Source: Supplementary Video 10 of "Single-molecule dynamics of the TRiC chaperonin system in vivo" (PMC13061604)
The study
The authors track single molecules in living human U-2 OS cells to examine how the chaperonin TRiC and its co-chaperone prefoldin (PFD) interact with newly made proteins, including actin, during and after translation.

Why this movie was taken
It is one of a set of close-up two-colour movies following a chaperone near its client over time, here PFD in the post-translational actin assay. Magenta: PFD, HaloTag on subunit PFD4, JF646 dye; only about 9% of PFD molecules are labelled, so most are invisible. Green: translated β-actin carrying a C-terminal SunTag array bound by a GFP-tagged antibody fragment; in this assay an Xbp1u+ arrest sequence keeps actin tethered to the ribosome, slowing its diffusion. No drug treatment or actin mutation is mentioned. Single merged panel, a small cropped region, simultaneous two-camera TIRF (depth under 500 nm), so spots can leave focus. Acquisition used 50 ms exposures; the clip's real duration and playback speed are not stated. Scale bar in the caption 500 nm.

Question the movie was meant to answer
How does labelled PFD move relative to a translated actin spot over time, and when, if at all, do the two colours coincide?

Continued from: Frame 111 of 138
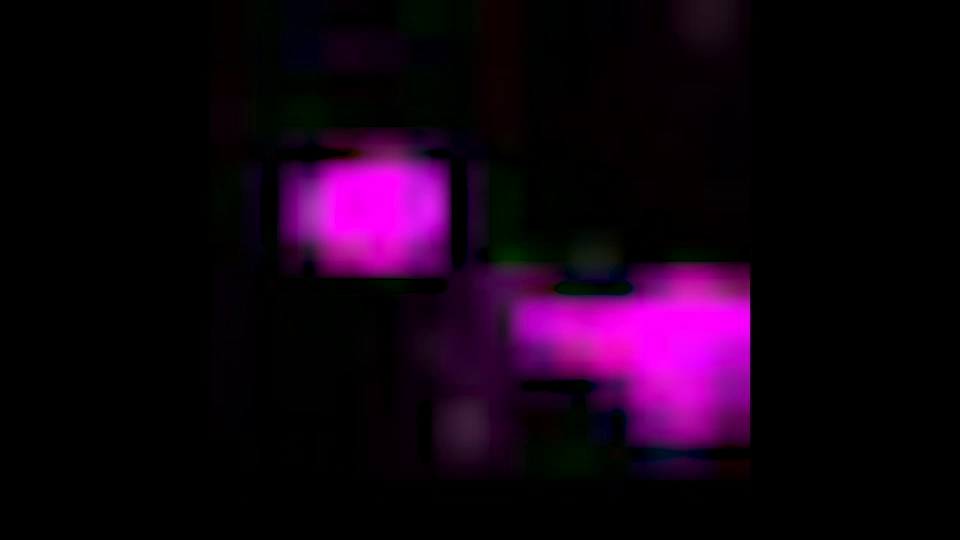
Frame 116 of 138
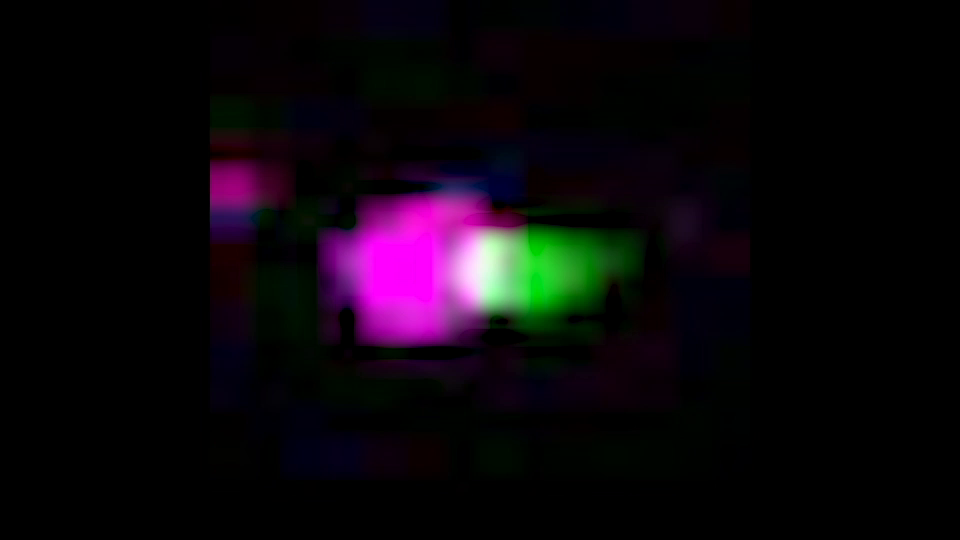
The labelled PFD drifts back to the first actin's site and overlaps the client again, ending the long separation. It moves toward the site in small steps over successive distinct images, reaching it while actin is missing there. Actin then returns brightly, within a spot-width of its old place, with its edge meeting PFD's. PFD next shifts by nearly a spot-width to lie alongside the actin, and the shared zone becomes wider and brighter.

This makes a renewed encounter possible, but the centres stay somewhat more than a spot-width apart and the offset changes direction as the overlap grows, so one rigidly bound pair is unlikely. Both signals look stretched, so saturated edges, motion during the exposure or a second complex could create much of the overlap. PFD arriving before actin is visible leaves the order of any binding unknown.

The broad PFD group beyond the actin vanishes in one step, so it was probably mobile complexes passing through. An actin and weaker PFDs then appear there briefly without coinciding.

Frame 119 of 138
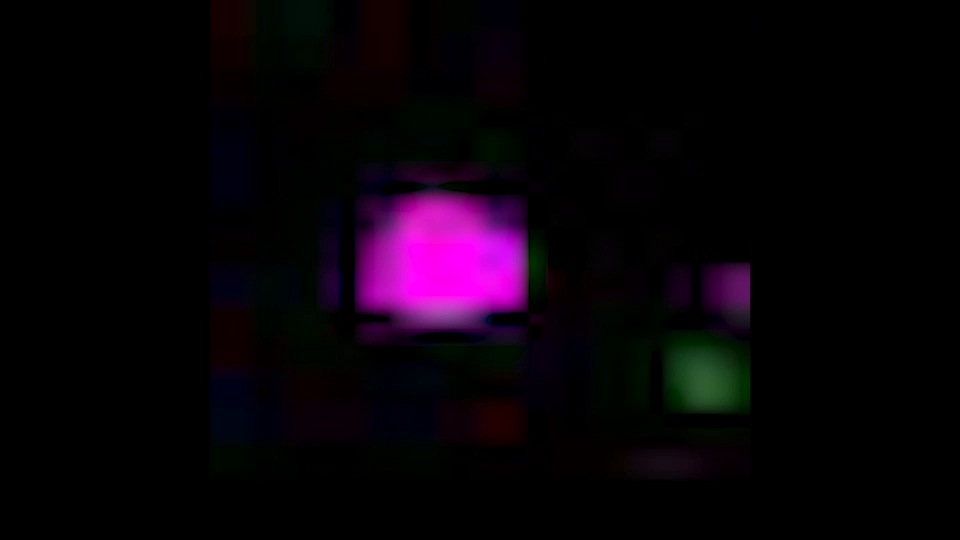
The labelled PFD and the first actin come closer together than at frame 116, but the encounter ends at once, with PFD staying and the client vanishing. PFD shifts toward the actin while the actin's stretched signal contracts. Their centres then lie just under a spot-width apart, with a strong zone of overlap. The contraction may mean the actin moved, or that a second chain at its outer end was lost.

In the next image the actin is gone from its site, leaving at most a faint trace at PFD's edge, while PFD stays bright and edges further toward the vacated place. If one tightly bound pair had sunk out of the illuminated layer, both signals should have dimmed. A brief encounter, or PFD held by a neighbouring unseen partner, therefore fits better, as at frame 61.

A dimmer actin appears at the crop's edge, abutting a weak PFD without coinciding. It could be the first actin displaced, but another chain arriving is equally possible.

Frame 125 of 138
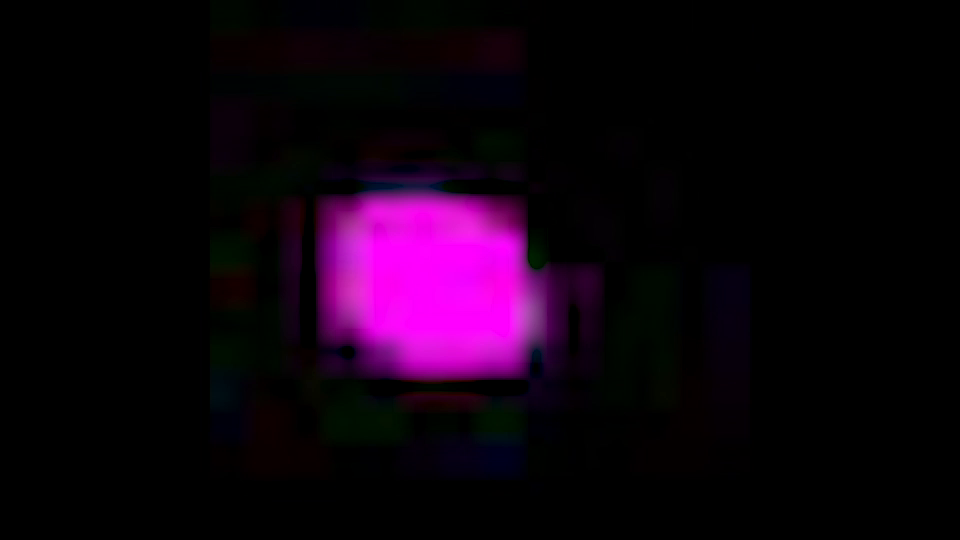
PFD and the first actin appear and disappear at this site separately and together, which looks more like repeated short visits than one continuous stay. PFD itself first drops almost out of view while the actin is still missing, so whatever kept it here at frame 119 did not keep it continuously visible. One image later both are back: the actin is bright at its old place and PFD overlaps it, with centres about half a spot-width apart. Returning together could mean that both rose into the illuminated layer, or that a new PFD met the client.

The bright PFD is then lost while the actin remains. The actin looks pale, because a weak PFD signal, about three times stronger than this actin usually shows when alone, lies almost exactly on its centre. This is the best-centred coincidence so far and could be a single labelled PFD on its client, but it is faint and lasts only one image.

PFD next returns brightly with a weak actin inside it, off-centre, and finally becomes much broader as the actin vanishes. Only this last state shows PFD without its client. A second labelled complex arriving, or movement during the exposure, could explain the breadth, although saturation exaggerates it. Exchange among several PFDs, dye blinking and movement in depth could all contribute to the sequence.

The dim actin and weak PFD at the crop's edge are both gone. They only abutted before, so their shared loss does not show that they left as a pair.

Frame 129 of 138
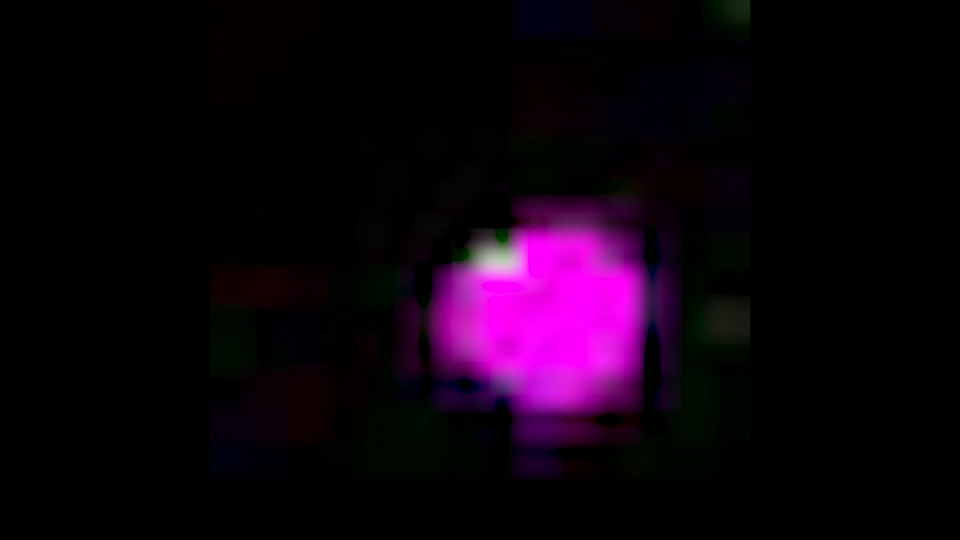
PFD moves past a client that largely holds its position, so this renewed encounter looks more like passing or neighbouring than capture. Actin, possibly the first one returning, reappears at PFD's edge with a small zone of overlap, and then brightens strongly while PFD lies further off, overlapping it only along one side. Next, actin falls to a small patch on PFD's edge as PFD stays bright. Over these steps PFD's centre travels about one and a half spot-widths, mainly in one direction, and its offset swings from one side of the actin to the other; a single firmly bound pair should keep its offset.

PFD's signal also shrinks and then broadens again, so several labelled complexes may be exchanging here rather than one travelling, although motion during the exposure and saturation could contribute. If the unseen partner proposed at frame 119 exists, it is probably mobile. Another PFD appears at the crop's edge for a single image, without clear actin.

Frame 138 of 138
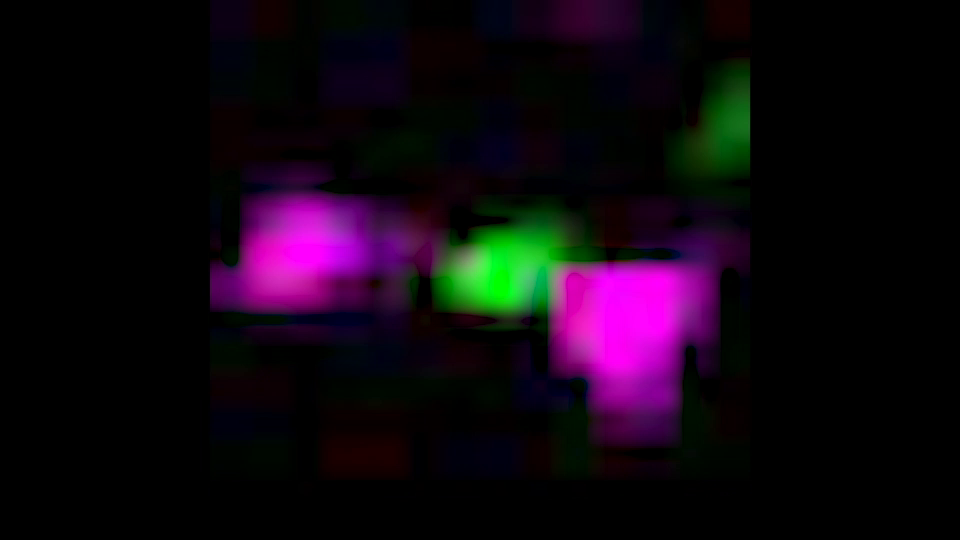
The movie ends with PFD beside an actin client but not bound to it in any way we can see. The nearby PFD first becomes compact, then dims while weak actin appears briefly on its other side, perhaps a different chain. Actin then brightens close to the first client's old site and, though it flickers, keeps its place, probably ribosome-tethered, as PFD lies alongside. Their edges overlap in two images and only abut in the one between and in the last, when their centres are nearly two spot-widths apart.

Meanwhile a very large PFD signal, probably several complexes, grows at the edge of the region, spreads into lobes beside this actin and is gone one image later. A separate PFD then appears on the actin's opposite side, either from that group or newly arrived.

Overall, labelled PFD repeatedly comes near translated actin and overlaps it, and at times is almost centred on it, but such close fits last only an image or two. That favours brief, repeated encounters or neighbouring partners over one lasting pair, although dark PFD, focus loss and saturation prevent measuring binding times here.

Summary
Newly made β-actin needs help to fold: in the established pathway, prefoldin (PFD) holds the unfolded chain and passes it to TRiC. Here a ribosome-tethered actin serves as a slow client. At frame 1, labelled PFD and actin are well apart. PFD arrives by frame 18, lying almost on the actin for one image, and overlaps it off-centre until both fade at frame 34. Both return, and PFD crosses over the actin and leaves before frame 53. It is back at frames 56–63, then separates by about two spot-widths at frame 64. From frames 64 to 113, PFD mostly stays or wanders nearby while the actin repeatedly vanishes and reappears close to its old place, probably by moving in depth; another actin signal sweeps over that PFD at frames 78–80. Overlap with the first actin resumes at frames 115–118 and again at 121–124, with PFD nearly vanishing in between. PFD then moves past the actin by frame 129, and at frame 138 PFD signals flank it. PFD thus repeatedly nears its client without forming a visibly stable pair.

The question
The movie answers this partly. It shows how the two signals move: actin keeps roughly one place while PFD approaches, shifts around it and leaves. They overlap at frames 14–33, 36–41, 59–63, 115–118, 121–124, 126–129 and, by their edges, 134–136. The best-centred coincidences, within about a third of a spot-width, are at frames 14, 36–38, 59 and 123, each lasting only an image or two. Strong PFD signal covers the actin's site in 41 of 110 distinct images, but in no more than about 5% at empty points around it. Yet actin is visible in 30 of those 41, little more than the 27 expected from how often actin shows there at all. PFD therefore gathers around this site without appearing and disappearing in step with the client. The changing offset argues against one rigid, lasting pair, but not against binding: in the companion movie of TRiC with the same client, the offset changes just as much. Dark PFD, focus loss and saturation prevent measuring binding times. One frame in five is a repeat; if the 110 images are consecutive 50 ms exposures, which is not stated, the whole movie spans about 5.5 seconds.

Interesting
First, PFD stays bright at or near the site when actin is missing (frames 56–60, 69–84 and 119), and for a time it occupies a spot about two spot-widths away almost without visible actin. An unseen client, perhaps on the same polysome, might retain it. I am moderately sure of the persistence, not its cause. Labelling ribosomes or mRNA and releasing chains with puromycin would test this.

Second, PFD moves about two spot-widths in small, mostly same-direction steps while actin keeps its place (frames 90–96). It may ride on a bulky carrier, but successive complexes could mimic this. My confidence is low to moderate. Time-stamped tracking with a ribosome label, with and without puromycin, could distinguish them.

Third, broad or lobed PFD signals appear (frames 85, 111 and 136) although only about 9% is labelled. They could reflect local PFD clusters, with more dark complexes present, or motion and saturation. My confidence is low. Unsaturated raw data, bleaching-step counts, shorter exposures and comparison with random cytosolic sites would test this.

